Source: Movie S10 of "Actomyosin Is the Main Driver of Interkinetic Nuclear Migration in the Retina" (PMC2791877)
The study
The authors film living zebrafish embryos to follow how progenitor nuclei move between the apical and basal sides of the retinal neuroepithelium (interkinetic nuclear migration), and perturb parts of the cytoskeleton to test what each contributes.

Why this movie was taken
It checks what bath-applied Colcemide, a colchicine derivative that targets microtubules, does in this tissue. The embryo is 28 h post-fertilization. The single grey channel is EB3-GFP, which marks the growing plus ends of microtubules; in the paper's control movie, bright apical dots of EB3-GFP label centrosomes. It is an in vivo confocal time-lapse in one panel, 2 min per frame, with a printed clock running from 0 to 314 min. The dose is 20 µM in the text (the caption says 20 mM, probably a typo). Exactly when the drug was added relative to 0 min is not stated. White arrows were added by the authors to point out particular cells. No scale bar is visible, and the apical and basal sides are not labelled.

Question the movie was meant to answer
Does Colcemide affect microtubule growth and dividing cells in the retinal neuroepithelium, and if so, how and when?

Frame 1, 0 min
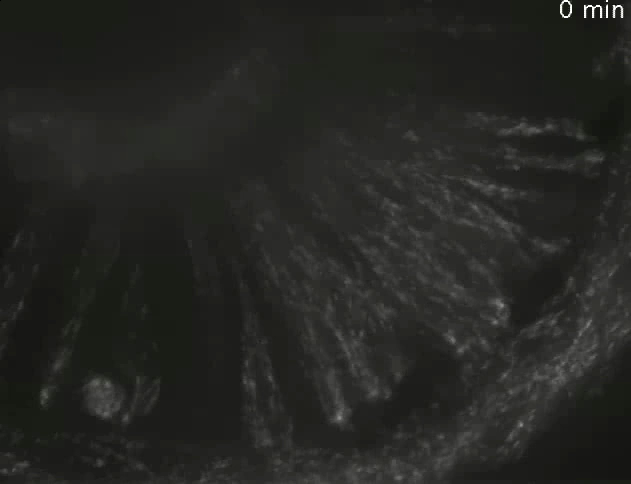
The retinal neuroepithelium is a single layer of elongated progenitors, each spanning from a basal end, probably toward the lens where the strands converge, to an apical end near the outer rim. The flatter labelled tissue beyond that rim is probably pigment epithelium and neighbouring cells. In this kind of epithelium, nuclei travel along the cell's length during the cycle and reach the apical surface to divide. There the cell rounds up, and its centrosomes organize a spindle. EB3 binds only the growing tips of microtubules, so its fine speckle reports polymerization. Colcemide binds tubulin and blocks its assembly, so the test is whether EB3 comets disappear and whether dividing cells can still build a spindle and leave mitosis.

At 0 min the microtubules appear to be still growing: EB3-GFP forms dots and short streaks lined up along the apicobasal axis of many progenitors, though a single frame cannot show the comets moving. Bright spots at several apical tips fit centrosomes, known to sit there in the control. One apical cell is round and filled with mottled EB3, so it is probably in mitosis, but no clear spindle can be made out. Dark gaps are probably cells with little or no EB3-GFP. Any drug already present has not visibly abolished growth.

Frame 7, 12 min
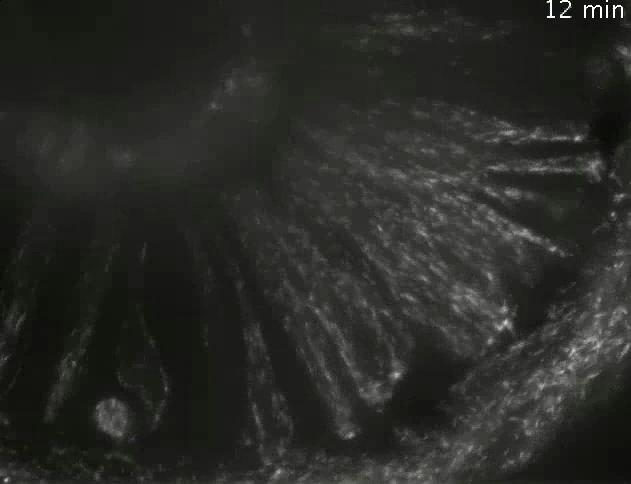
Microtubules are still polymerizing through these 12 minutes. Progenitors keep their short EB3-GFP streaks aligned along the apicobasal axis, and the streak pattern changes from frame to frame, as expected if new growing tips keep replacing old ones. Two minutes between frames is too long to follow single comets. Apical tips also keep bright spots, probably centrosomes. Either Colcemide has not yet reached an effective level inside the tissue or it has not been added. The brighter EB3 at 12 min is not evidence of more growth: it appears in one step across all tissues, including the lens-side haze, so an imaging adjustment is likely.

The round apical cell stays round and mottled, with no resolvable bipolar spindle and no division. Twelve minutes is too short to call this arrest. Beside it, EB3 now outlines a pear-shaped cell around a dark interior, probably a nucleus lying near the apical side and excluding the marker.

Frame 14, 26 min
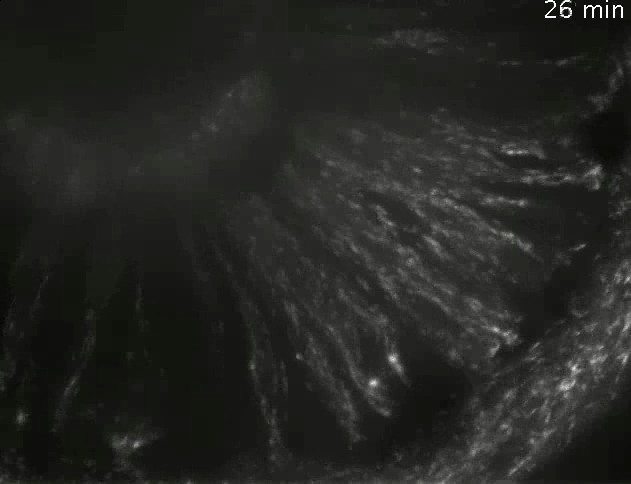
Microtubules are still growing along the progenitors, and their centrosomes remain active. Apicobasal EB3-GFP streaks persist and rearrange throughout, so any Colcemide present is not yet blocking assembly tissue-wide. Slightly sparser streaks in some cells by 26 min are not good evidence of a drug effect, since the tissue also shifts through the optical section.

At the apical end of one progenitor group, one EB3 spot becomes intense by 18 min, and from 22 to 26 min there are two, moving about a third farther apart. These are probably centrosomes. If they belong to one cell, it may be preparing for mitosis, when centrosomes typically recruit more nucleating material and separate into spindle poles. Two neighbouring cells' centrosomes remain an alternative, and no spindle is visible between them.

The round apical cell is probably leaving mitosis. It lengthens at 18-20 min, its mottled EB3 gathers toward the apical surface with one bright spot at 22-24 min, and by 26 min two bright spots sit close together there. That order fits a spindle being dismantled while centrosomes start interphase arrays again, perhaps one per daughter, although no furrow or daughter pair is resolved. It argues against arrest in this cell.

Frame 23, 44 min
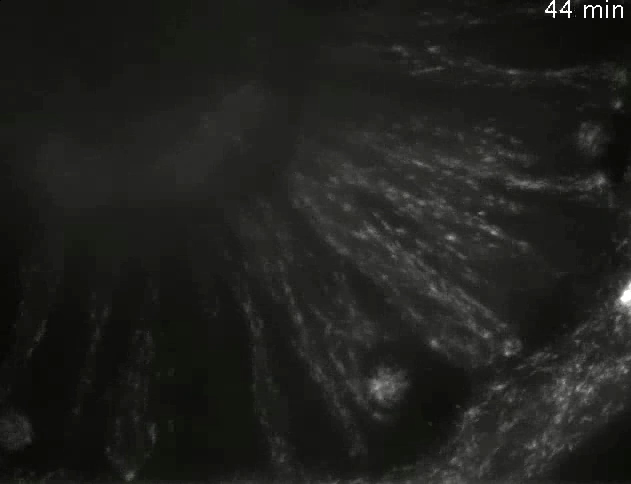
Several progenitors enter mitosis here, so microtubules can still reorganize. The paired apical EB3 spots noted earlier persist at 28 min, draw together at 30 min, and by 32 min are one compact, intense mass. By 34-36 min this opens into an oval crossed by EB3 fibres, and by 38-40 min it is a round cell full of EB3. This supports the one-cell reading: the two centrosomes probably began building a spindle as the nuclear envelope broke down. By 44 min the EB3 is a fuzzy central cluster without two clear poles. That could be a spindle seen end-on or out of focus, or one failing under Colcemide; about 12 minutes of rounding is too short to call arrest.

Two more apical cells round up at nearly the same time. In one, partly outside the view, an apical EB3 spot bursts into a star of short streaks at 32 min and becomes a round, mottled body by 34 min; the other is round from about 32-34 min. Where the first round cell had been, its two close apical spots merge into one by about 34 min beneath an elongated EB3 outline, as expected after mitotic exit, though no daughter pair is resolved.

Interphase progenitors keep aligned, changing streaks, somewhat sparser by 44 min, so growth continues; a slight early decline remains uncertain.

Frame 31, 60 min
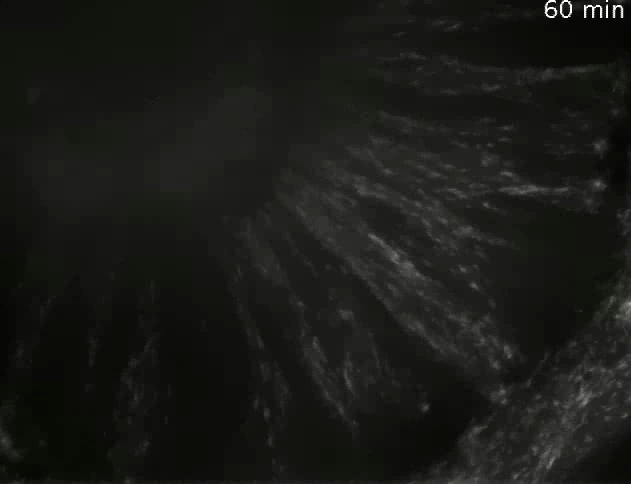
Mitotic cells probably complete or leave mitosis here, which argues that Colcemide is not yet enforcing a spindle block. The progenitor that rounded up at about 32-36 min loses its central EB3 cluster by 50 min, becoming evenly mottled. By 52-54 min its outline broadens and breaks up, and by 58-60 min a small apical spot, probably a centrosome, and sparse streaks occupy the area. Some 20 minutes of rounding fits an ordinary mitosis, in which the spindle disassembles and microtubules regrow as an interphase array. The other two round cells also fade between about 52 and 58 min, one giving way to apical spots and aligned streaks. No anaphase or daughter pair is resolved, and near-simultaneous fading could partly reflect a focal shift, so division is not proven.

Interphase progenitors still carry changing apicobasal streaks at 60 min, so plus-end growth persists; the slight thinning suspected earlier has not developed into a clear decline.

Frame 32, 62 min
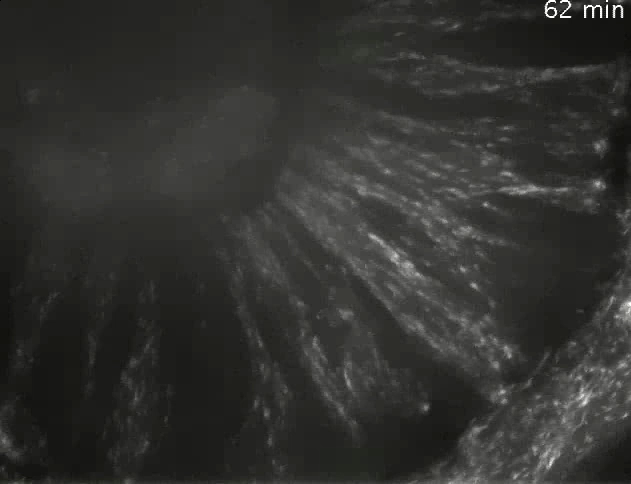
The retinal progenitors show no clear biological change in these two minutes. They remain elongated, with EB3-GFP streaks along the apicobasal axis and bright spots, probably centrosomes, at several apical tips. No new cell rounds up apically, and none shows a resolvable spindle. The EB3 signal rises everywhere at once, including the lens-side haze and the tissue beyond the apical rim, so it is an imaging or display change, not a burst of polymerization.

The streaks and dots stay in almost exactly the same places. In other cells, EB3 comets typically move microns per minute and individual ones last well under two minutes, so growing tips should have been replaced. Such a match could mean stalled growth, but with the simultaneous brightness step it more likely reflects a repeated or blended image. This interval therefore neither confirms continuing growth nor shows that Colcemide has stopped it; any loss of EB3 streaks or mitotic arrest has yet to appear.

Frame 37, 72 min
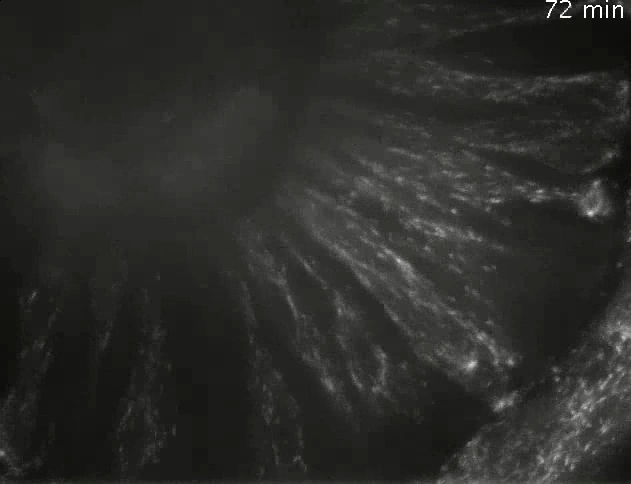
A progenitor enters mitosis at the apical surface and builds a spindle with two poles, so centrosome separation and spindle assembly still work. Its apical tip carries two EB3 spots at 64 min, only one of them distinct at 66 min. By 68 min, when the authors' arrow marks the cell, two intense spots lie apart along the apical surface. They are probably its centrosomes, nucleating more microtubules as they become spindle poles. By 70-72 min EB3 fills a compact oval between them, with a bright spot still at each end, and by 72 min the spots are farther apart. This is the form expected of an early bipolar spindle lying parallel to the apical surface after nuclear envelope breakdown. EB3 streaks run basally from it, perhaps in its own thin process or in a neighbour.

In another progenitor group, one apical spot becomes intense at 70 min and broadens by 72 min, possibly a centrosome maturing.

Interphase progenitors again change their streak pattern from frame to frame, which favours a repeated or blended image at 60-62 min over stalled growth. Colcemide still shows no clear block of polymerization.

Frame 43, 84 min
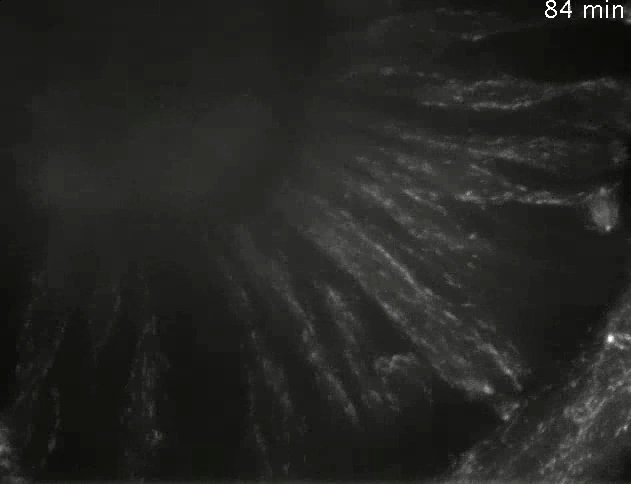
The mitotic progenitor holds a bipolar spindle about 14 minutes after rounding up, with no anaphase or cleavage. A bright EB3 spot stays at one end of the cell along the apical surface and a weaker one at the opposite end, the two probably being its spindle poles. EB3 fills the oval between them, at times as an outline with a slightly darker middle where chromosomes may lie, and the poles stay at a nearly constant distance after about 76 min. This is what a metaphase-like spindle would look like, so growth in the spindle is not visibly failing; the earlier cell took about 20 minutes. Streaks persist in the thin strand running basally from it, probably its basal process.

Interphase progenitors still rearrange their EB3. By 82-84 min many show thin, continuous lines as well as separate dashes, but the pattern keeps its contrast relative to the cells' brightness, so the dimming, shared by the lens haze, is not good evidence of fewer growing ends. The outer tissue also dims but keeps its speckle; one compact spot, probably a centrosome, stands out there from 78 min. The other apical spot suspected of maturing leads to no rounding.

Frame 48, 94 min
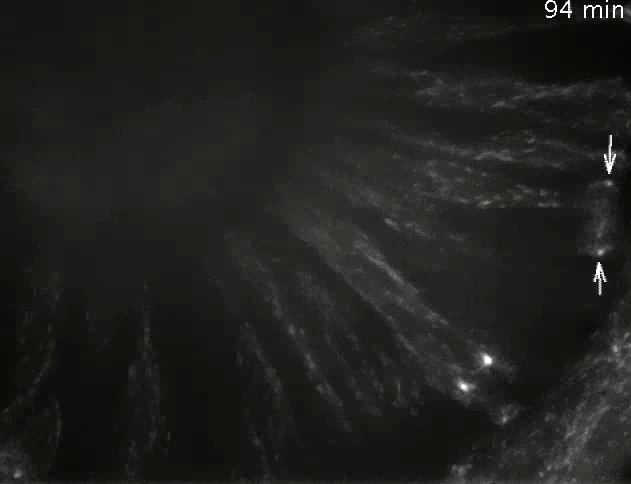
The progenitor that rounded up at about 70 min enters anaphase, so its spindle microtubules can still work under whatever Colcemide is present. Until about 86 min it stays compact; it begins to lengthen at 88 min, and by 94 min its two EB3 spots, the spindle poles now marked by arrows, have moved apart along the apical surface to nearly twice their distance at 84 min. EB3 between the poles thins, as expected when the spindle elongates and is remodelled, but no cleavage furrow or daughter pair is resolved yet. Anaphase about 20 minutes after rounding argues against arrest.

In the neighbouring progenitor group, two apical EB3 spots intensify from 88 min, with short streaks radiating from one by 92 min. They are probably centrosomes increasing nucleation before mitosis, either of one cell or two neighbours.

Interphase progenitors keep changing streaks, though dimmer and sparser by 94 min. With general dimming, a drug effect on growth remains uncertain.

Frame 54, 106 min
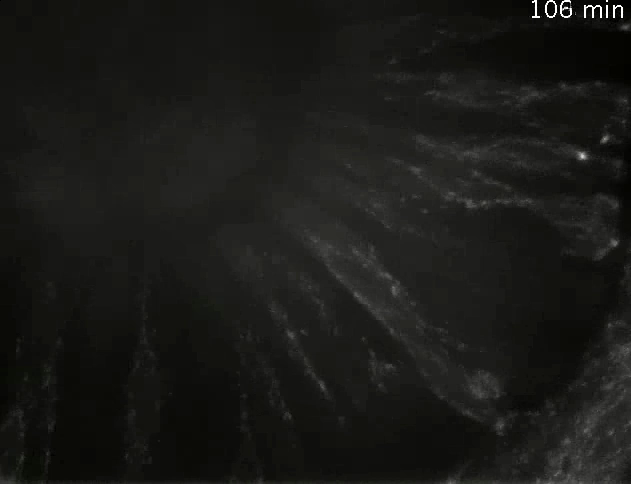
The dividing progenitor probably completes division here, so its spindle did its job. At 96 min EB3 marks both poles plus a band just inside one of them. By 98 min the space between has cleared, and the two poles sit at the apical surface while faint EB3 spreads basally into a broader outline. They then come closer together, from their widest at 94 min to little more than half that by 102-106 min. By 102-106 min a faint EB3 line divides the outline into two dark-centred lobes, each beneath its own apical spot. These are probably two daughters, with EB3 around their nuclei and one centrosome each, drawing together as they return to a columnar shape; the furrow itself was not resolved.

The neighbouring group's two centrosomes now appear to belong to one cell. By 96 min they lie closer together at the ends of a compact, spindle-like oval; by 100 min this is a round, mottled body without poles, which then dims. Its spindle may be losing microtubules to Colcemide, or may have tilted out of focus; earlier cells also turned hazy.

In a third progenitor, one apical spot brightens and shifts basally while another appears nearer the surface by 106 min, probably centrosomes separating before mitosis. Interphase streaks are sparse but still changing, so growth continues.

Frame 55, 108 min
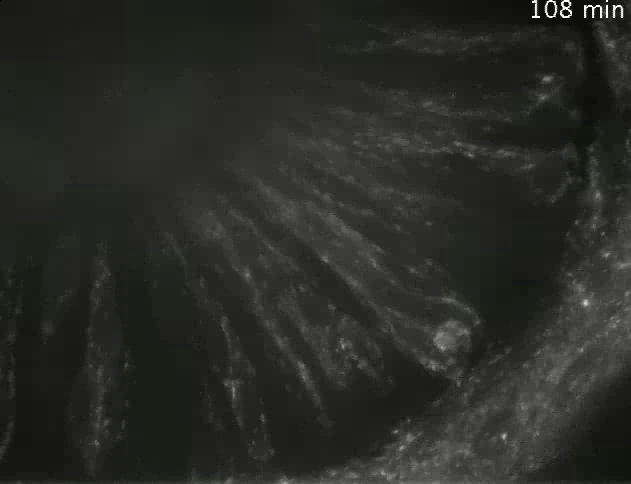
The progenitors show no clear change of state in these two minutes. The whole tissue shifts together and brightens everywhere, lens haze included, so the microscope was probably repositioned and refocused; this is not a burst of microtubule growth.

After the shift many retinal progenitors still carry apicobasal EB3 dashes, so much of the sparseness noted from about 94 to 106 min was probably dimming or focus, although some real decline cannot be excluded. The outer tissue does the opposite: its EB3, still speckled at 106 min, becomes brighter but smoother. That could be Colcemide taking effect sooner in this layer, or simply a different plane through it, since it coincides with the refocusing.

The round mitotic cell keeps a compact, EB3-rich body, so its earlier fading was not wholesale loss of spindle microtubules. It has no distinct poles, which fits a spindle seen end-on or a disorganized one; about 8 minutes of rounding is not arrest. EB3-lined strands flank it, probably neighbours' apical processes. The third progenitor's two apical spots are close together with haze between them, and the recently divided pair's outline lies beside it; both moved with the rest of the tissue, which supports their identity.

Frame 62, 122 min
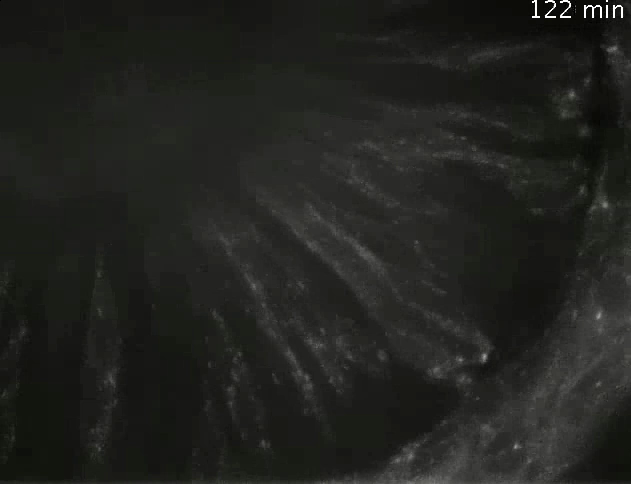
Two progenitors go through mitotic stages here, so Colcemide still lets cells enter mitosis and probably leave it. The cell that rounded up near 100 min loses its compact EB3 body from about 112 min. By 116 min one intense spot sits at the apical surface, with faint EB3 extending basally from it, and by 122 min a weaker patch lies a little way along the surface. This fits spindle breakdown, with centrosomes reorganizing interphase arrays, perhaps in two daughters. No anaphase or furrow is resolved, so a cell leaving focus beside a neighbour's centrosome remains possible.

The third progenitor probably enters mitosis: its apical spots give way to a round, mottled body by 110-112 min, supporting the earlier reading of centrosomes separating. It is still round at 122 min, with brighter points within it but no two clear poles; about 12 minutes is an ordinary length.

Interphase streaks still change, but they dim and the pattern carries over more from one frame to the next than before, so growing tips may be replaced more slowly. The outer tissue stays smooth, with compact spots, probably centrosomes, standing out against diffuse EB3. Its speckle has not returned in the 14 minutes since the refocusing, so reduced growth there is becoming likelier.

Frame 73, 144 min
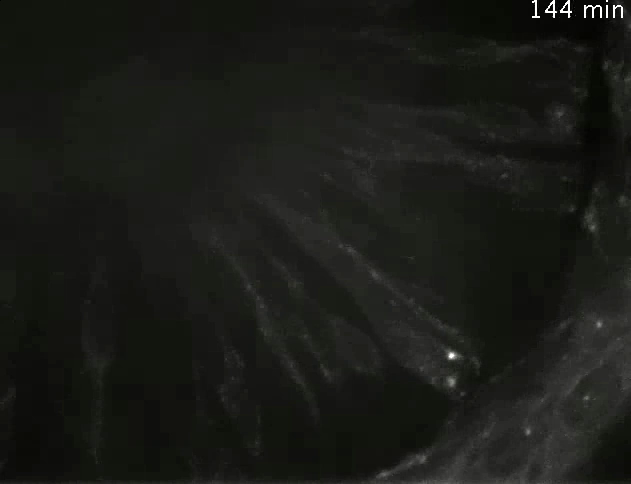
A progenitor is probably preparing for mitosis while microtubule growth weakens around it. From about 136 min EB3 gathers at the broad apical end of one cell. By 138-140 min it shows two spots, and by 144 min these are intense but hardly farther apart. They are probably maturing centrosomes; no spindle is visible yet.

Elsewhere interphase progenitors lose most of their EB3 dashes, steadily from about 130 min, keeping faint, smoother lines that change little over several minutes. The outer tissue also becomes diffuse around dark, probably nuclear, areas while its compact spots persist. EB3 without growing ends to bind would spread through the cytoplasm like this, so Colcemide is probably now suppressing growth away from centrosomes. Strengthening spots argue against bleaching alone, though the overall dimming leaves focus as a contributor.

The third progenitor stays round and mottled throughout, in the same place, without separating two poles. It has now been rounded for about 34 minutes against 20-24 for earlier mitoses in this movie and a mean of 29 minutes in untreated zebrafish retina (PMC3814721), the first sign that Colcemide is delaying mitosis.

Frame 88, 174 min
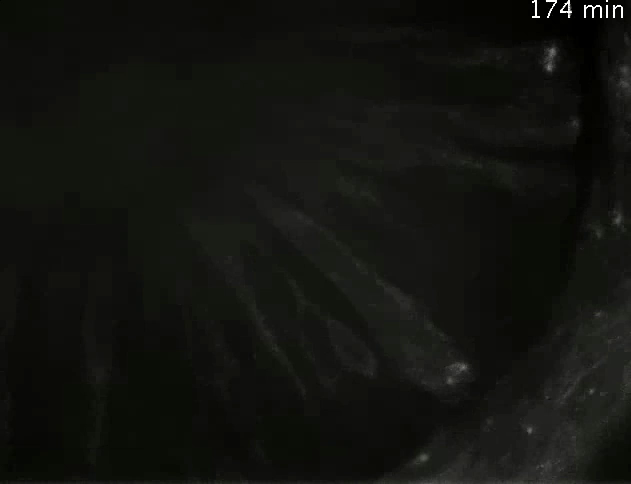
Colcemide now probably weakens the spindle without stopping cells from entering mitosis. The progenitor that was preparing to divide keeps two intense centrosomes to 150 min; they are bridged by a bar of EB3 at 152 min and a compact mass at 154 min, probably an early spindle. From 156 min two weaker spots are again visible, marked by the authors' arrow at 160 min, and to 174 min they remain two poles with faint EB3 between them. Their spacing fluctuates but averages only about 60% of that in the earlier cell before its anaphase, and it does not grow. Too few or too short microtubules to push the poles apart would explain this small spindle, though tilt could shorten it too. About 20 minutes is not yet arrest.

A progenitor farther along the apical surface enters mitosis too: one spot brightens, two are distinct by 168 min, and a compact mass forms by 174 min.

The third progenitor leaves its rounded state late. Its body breaks into several spots at 150-154 min, about 40 minutes after rounding, and by 156-160 min small apical spots remain. No pole separation was seen, so it may have divided late or slipped out of mitosis undivided.

Interphase cells now hold mostly smooth, diffuse EB3, supporting reduced growth, although everything also dims.

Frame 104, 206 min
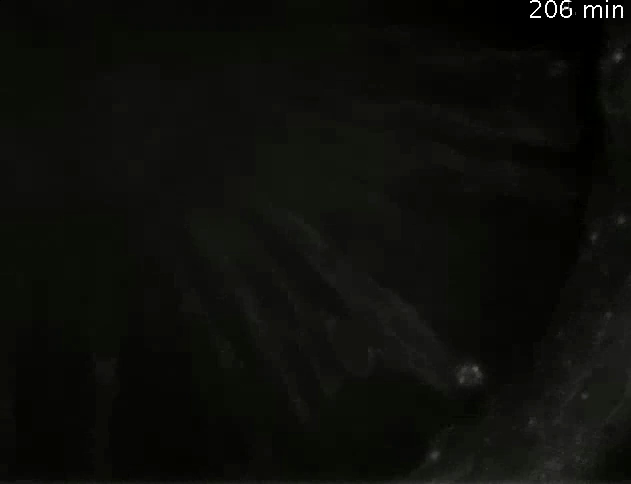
Colcemide now probably holds two progenitors in mitosis, because their spindles cannot keep growing enough microtubules to separate the poles. The cell arrowed at 160 min, and again at 194 min, stays at the apical surface throughout. To about 188 min it keeps a small bipolar form: two EB3 poles at a constant short distance, with fainter EB3 around the space between them. From about 190 min the poles lose their prominence and the EB3 becomes a ring of spots around a darker centre, still there at 206 min. The centre could be condensed chromosomes excluding EB3, with short microtubule remnants around them, but DNA is unlabelled. Some 50 minutes without anaphase, against about 20 earlier, makes arrest more likely than a tilted spindle.

The second mitotic progenitor's bright, elongated mass becomes compact by 180 min. It fades strongly from about 186 min, more than the tissue around it, but remains a small round cluster in the same place at 206 min, some 30 minutes after rounding, and its poles never separate. Its spindle is probably losing growing ends, though focal drift could contribute.

Interphase progenitors retain faint, smooth EB3 with almost no dashes, and the outer tissue loses fine streaks while compact spots persist. Suppressed growth fits, but bleaching or drift may exaggerate the dimming.

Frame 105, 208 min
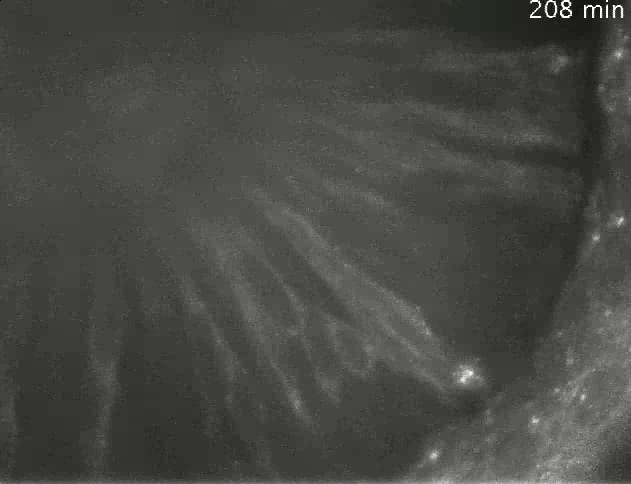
The progenitors show no clear change of state in these two minutes, but the loss of microtubule growth now looks more real. EB3-GFP brightens in every tissue at once, including the lens-side haze, so an imaging adjustment is likely, not recovered polymerization. Unlike at 108 min, when a sharper view brought the EB3 dashes back, interphase progenitors now appear mostly filled with smooth, diffuse EB3 along their length, with only a few dots. Dimming alone therefore does not explain the missing dashes; Colcemide has probably left few growing ends for EB3 to bind. In the outer tissue, compact spots, probably centrosomes, stand out from a diffuse background with few short streaks.

The arrested-looking progenitor stays rounded at the apical surface. Its ring of EB3 now appears as a compact cluster with two bright spots close together, perhaps unseparated poles, within a faint halo. A slightly different focal plane could explain this, so the ring's dark centre is weak evidence for chromosomes. There is still no anaphase.

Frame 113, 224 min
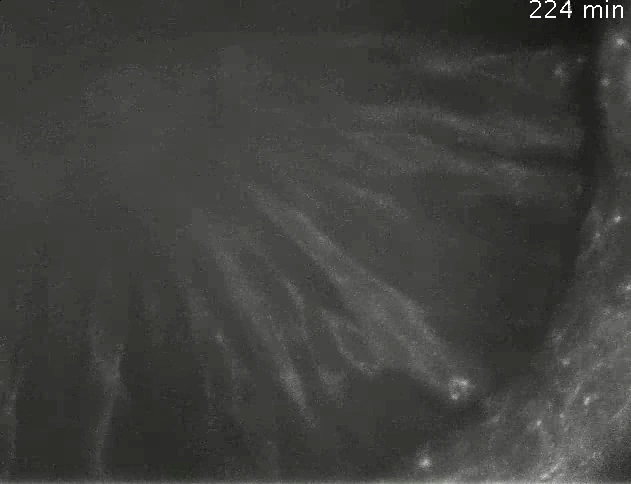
Colcemide probably still holds the apical progenitor in mitosis: its EB3 keeps rearranging, but the cell neither separates its poles nor divides. The two-spot cluster seen at 208 min opens into a ring by 210 min, becomes irregular around 216 min, and again surrounds a darker centre at 222-224 min. The ring's return makes a real central body, perhaps chromosomes excluding EB3, more plausible. The cluster can be followed from frame to frame, so this is probably the same cell, rounded for about 70 minutes, over three times the earlier mitoses. Short microtubule remnants or clustered centrosomal material could carry the EB3; a dying cell is also possible.

The second mitotic progenitor farther along the apical surface also persists: its EB3 forms a small ring at 214 min and an irregular cluster by 224 min, in the place it has held since about 174 min. At 50 minutes without pole separation it is probably a second failed spindle, though the cluster is weak and could partly be leaving focus.

Interphase progenitors retain smooth EB3 without a return of dashes, so growth probably remains suppressed. The outer tissue keeps compact spots and some thin lines, possibly surviving microtubules or cell edges.

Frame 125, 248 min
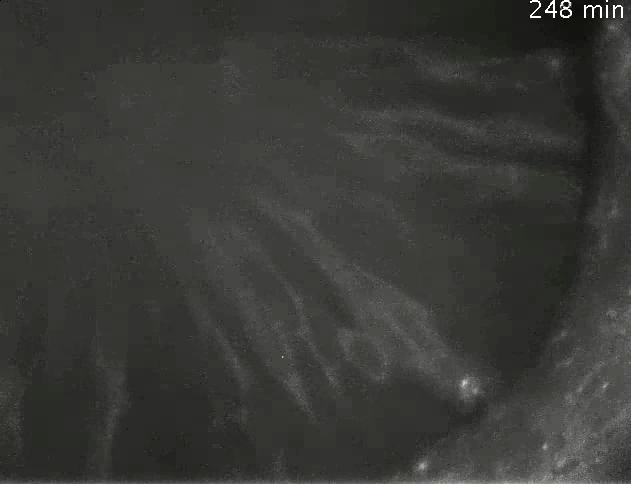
Colcemide probably still holds the apical progenitor in mitosis: its spindle can neither separate its poles nor be taken apart for mitotic exit. For most of this interval its EB3 surrounds a darker centre, clearest at 228-232 and 240-244 min, with one or two brighter spots on the ring; by 248 min it is more compact, with one dominant spot. A ring that lasts so long fits short microtubule remnants or centrosomal material around condensed chromosomes better than a chance focal plane. The cell has been rounded for over 90 minutes. Its persistent, changing EB3 makes death less likely, though not excluded.

The second mitotic progenitor's cluster stays near its place, brighter at 228-230 min and weak by 244-248 min, still with no poles moving apart. Its dimming accompanies the general loss of signal, so exit cannot be told from fading.

Interphase progenitors regain no dashes. Beside the arrested cell, smooth EB3 still outlines a dark oval, probably a nucleus near the apical side or a gap between processes. The outer tissue keeps its compact spots while its brightness falls.

